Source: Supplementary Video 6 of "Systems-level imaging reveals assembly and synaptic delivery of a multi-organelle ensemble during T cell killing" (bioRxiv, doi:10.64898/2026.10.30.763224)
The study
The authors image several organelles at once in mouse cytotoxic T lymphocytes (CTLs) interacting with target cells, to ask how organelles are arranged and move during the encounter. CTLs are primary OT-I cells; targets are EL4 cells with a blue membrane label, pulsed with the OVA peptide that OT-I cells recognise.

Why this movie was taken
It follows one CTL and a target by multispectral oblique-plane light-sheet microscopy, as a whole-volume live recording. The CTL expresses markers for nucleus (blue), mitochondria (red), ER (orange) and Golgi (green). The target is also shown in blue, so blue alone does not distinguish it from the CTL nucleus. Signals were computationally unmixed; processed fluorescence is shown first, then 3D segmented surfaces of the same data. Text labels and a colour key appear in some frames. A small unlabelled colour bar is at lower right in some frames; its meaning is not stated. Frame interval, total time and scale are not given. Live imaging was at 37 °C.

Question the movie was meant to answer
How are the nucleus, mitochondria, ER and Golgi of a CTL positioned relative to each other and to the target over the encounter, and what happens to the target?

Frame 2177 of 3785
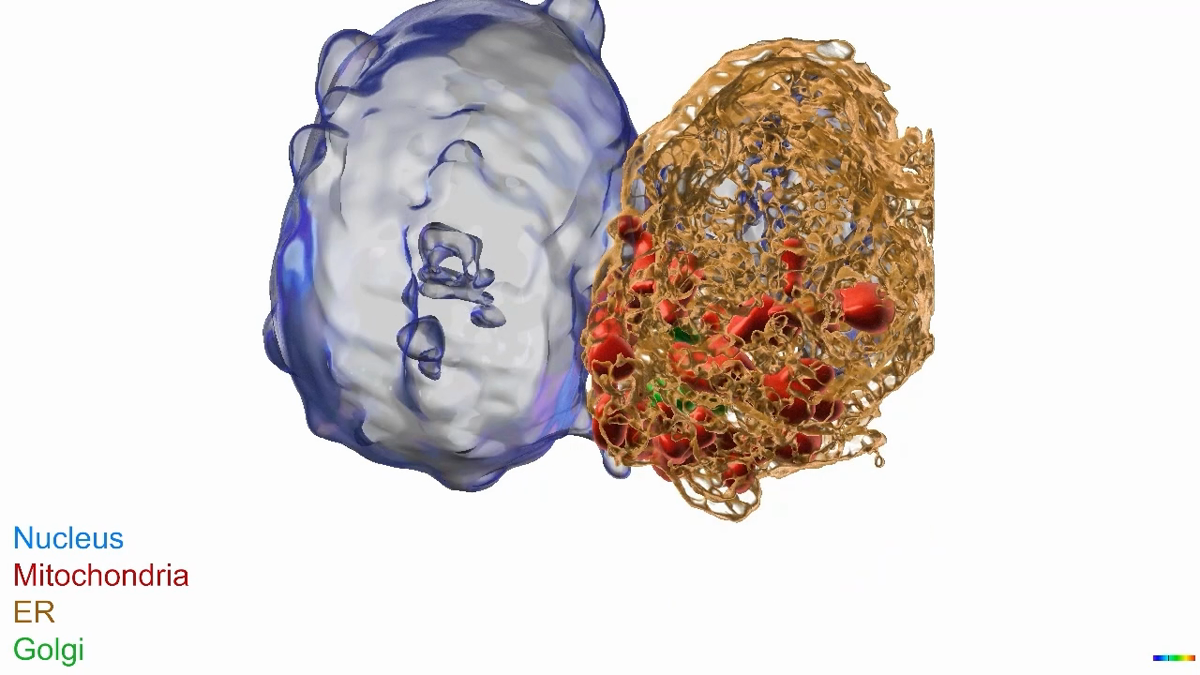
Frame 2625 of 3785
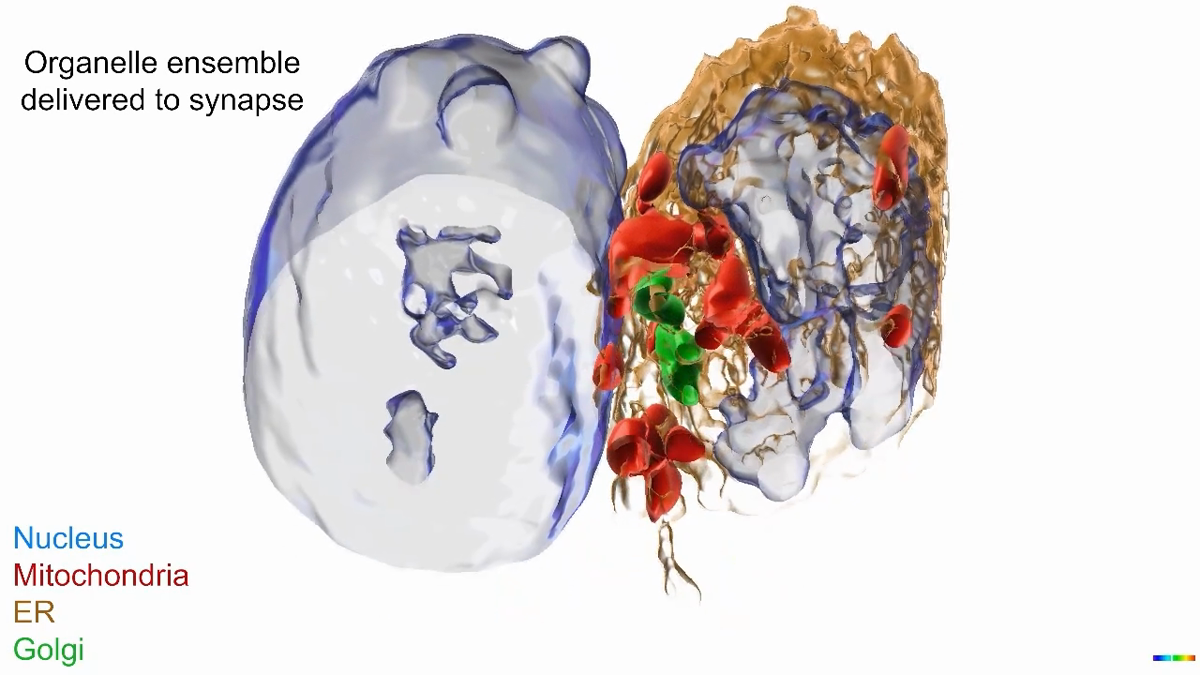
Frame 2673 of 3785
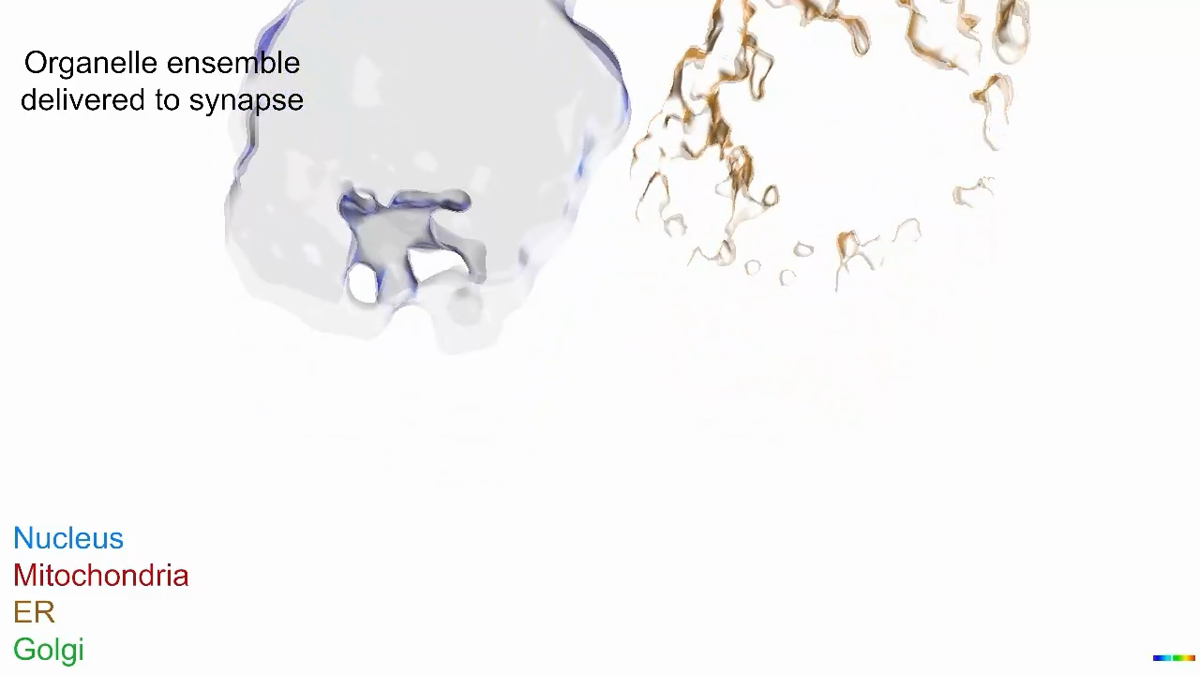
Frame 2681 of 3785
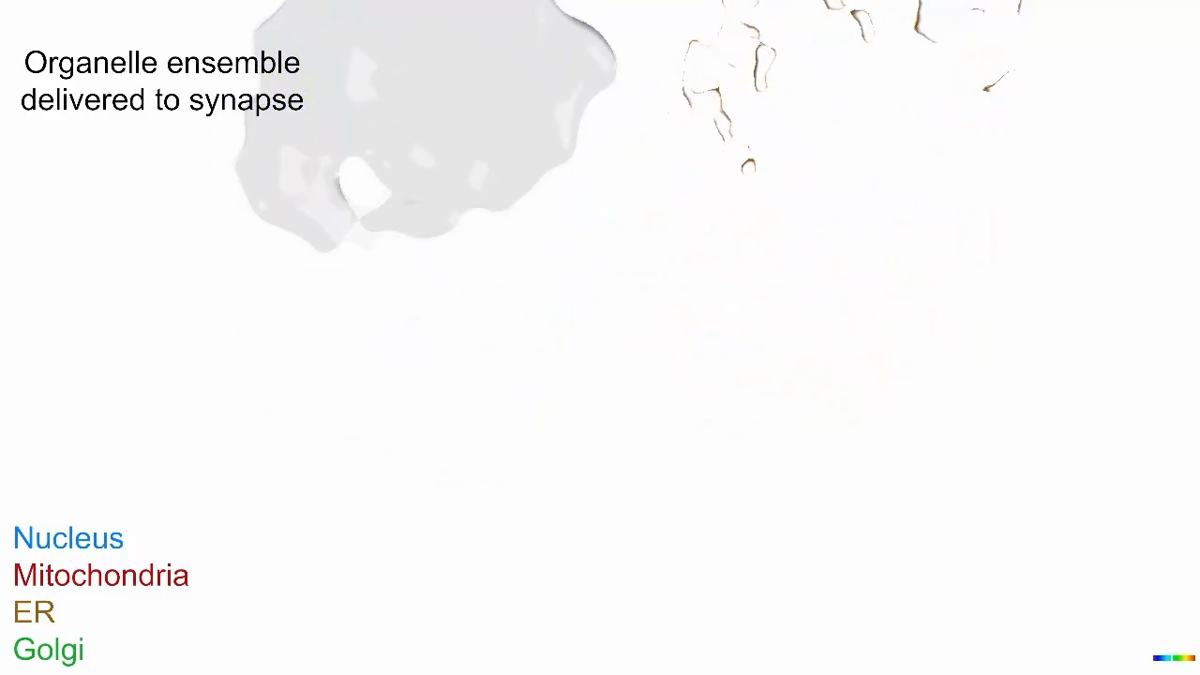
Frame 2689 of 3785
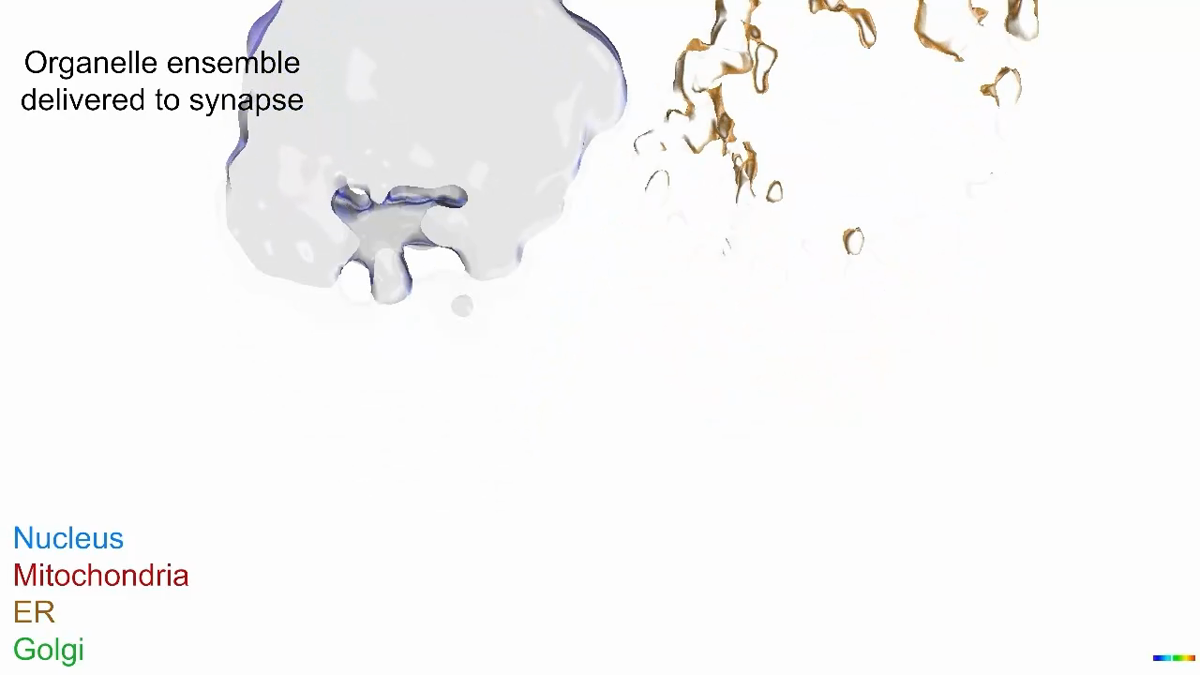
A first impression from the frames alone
The still-whole target accumulates internal hollows before it bursts. Seen: the target shows little internal structure at 1945. It has a row of small separate hollows at 2048, a branched body plus an oval one by 2558-2745, and several bodies, some beside the contact, at 3274. The outline stays whole until the next state, in which it ruptures. Recurrence and shape change over several states argue against one faulty segmentation. Known: perforin damage can trigger membrane repair by endocytosis, and dying cells vacuolate. Inference: the hollows could be large-scale internalised membrane, infolds or swelling compartments that mark sublethal attack before lysis. The membrane label alone does not identify them, and ordinary label uptake in EL4 cells is a serious alternative.

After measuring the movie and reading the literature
Target-cell hollows are probably a surface-drawing artefact
In one filmed encounter, the drawn surface of the target cell shows changing internal cavities before it bursts, but the killer cell's own nucleus, drawn in the same blue, also becomes full of holes, so weak patchy signal is the likeliest cause.

The tests that would decide this could not be run. The target's raw fluorescence volume is never shown, no segmentation setting for it was found, and no unpulsed or perforin-deficient control was found among the movies opened. Everything below concerns one target in one encounter.

The internal bodies are present in the rendering. Three small ones appear at 2052, a branched one by 2150, a ring-like one at 2213, a branched plus an oval one at 2612, and several, some near the contact, at 3263-3333. The outline is whole until the ruptured state at 3340.

"Accumulates" is too strong. The main body's area rises from 4586 to 11071 pixels between 2115 and 2213, then falls to 5588 in the next state. A closed oval and folded bodies already exist at first contact. The branched body lies within roughly the outer 15% of the far flank (hand readings). The first hollows also precede docking of the CTL's Golgi and mitochondria, though granules are not labelled.

The best control is inside the movie. The CTL nucleus carries the same fluorophore, TagBFP. It is a mostly continuous surface at 820, sponge-like at 3697, and a set of parallel vertical bars at 3753. Gaps and stripes in the blue surface thus occur in the cell that survives. The paper's projections of what looks like the same event show dark vertical streaks across the target, and the first hollows form a vertical column in a similar view. I put threshold dropout in dim, striped signal at about 78%, ordinary unlabelled anatomy at 13%, real pre-lytic change at 6% and glass-side infolding at 3%.

Several results go the other way. Hollows are larger after 2045 than just before; some lie near the contact before rupture; the nucleus is worst only later and might be changing for real; Video 5, also light-sheet, lacks large hollows; Video 7 shows no cavities or streaks in raw projections. Video 4's shell at 0 s comes from another microscope and shows only that a void needs no attack. None of 3 other movies repeats the sequence.

The paper does not describe target interiors in the passages read, in Fig 3, or in the searched supplement. The nearest paper opened, PMC8410835, reports perforin-dependent sublethal damage by calcium, nuclear and DNA readouts, not hollows in a membrane-labelled surface. A threshold sweep of the unmixed blue volume around 2213 and 2241 would settle the matter.

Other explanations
(1) Ordinary EL4 anatomy (unlabelled nucleus or clefts, existing compartments) emerging as label bleaches or the cell rounds: about 13%. For: neighbouring blue cells with no visible CTL already contain many bright puncta; the target is rounder at 3074 than 2612. Against: bright puncta are not dim hollows, and bleaching could not be measured.
(2) True pre-lytic change (vacuoles, infolds, repair endocytosis after perforin): about 6%. For: bodies near the contact in the last whole state, then rupture. Against: first hollows at 2045-2157 precede docking of Golgi and mitochondria in this CTL; early and large bodies are central or on the far flank; area is not monotonic; compartments lined by internalised labelled membrane should be bright-rimmed, which the surface cannot show (inference). Granule position is not labelled here, so earlier secretion is not excluded.
(3) Infolding of a glass-facing surface: about 3%. For: flush position and straight facet at 2486. Against: which flank faces the glass is not stated.

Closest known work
OPENED: PMC8410835 (Nat Commun 2021; passages). Same: OT-I CTLs attacking OVA targets, with perforin-dependent damage before death. Different: it reads calcium influx, nuclear envelope rupture and DNA damage, largely in melanoma targets; the search words vacuol and endocyt brought up no pre-lytic hollows. It also cites vesicle-fusion repair after perforin pores. NOT OPENED (abstract openings only): PMC13396504, repair of perforin damage; PMC10667805, endocytosis after streptolysin O; PMC7725609, tubular endocytosis in toxin-wound repair. What would be left as new is only a visible hollow stage before lysis, which is not established here.

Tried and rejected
Automated dark-area totals as a growth measure: rejected, since 5-11% appears in all states. Clip windows as proof of surface openings: unproven. Clock times for each state from Fig 3d: rejected, the cuts do not fit 45 s steps cleanly. Bleaching from Fig 3d: pixels not accessible to scripts. Search for farnesyl-label distribution: nothing on point. Video 7 as a raw-signal control: only projections, so weak.

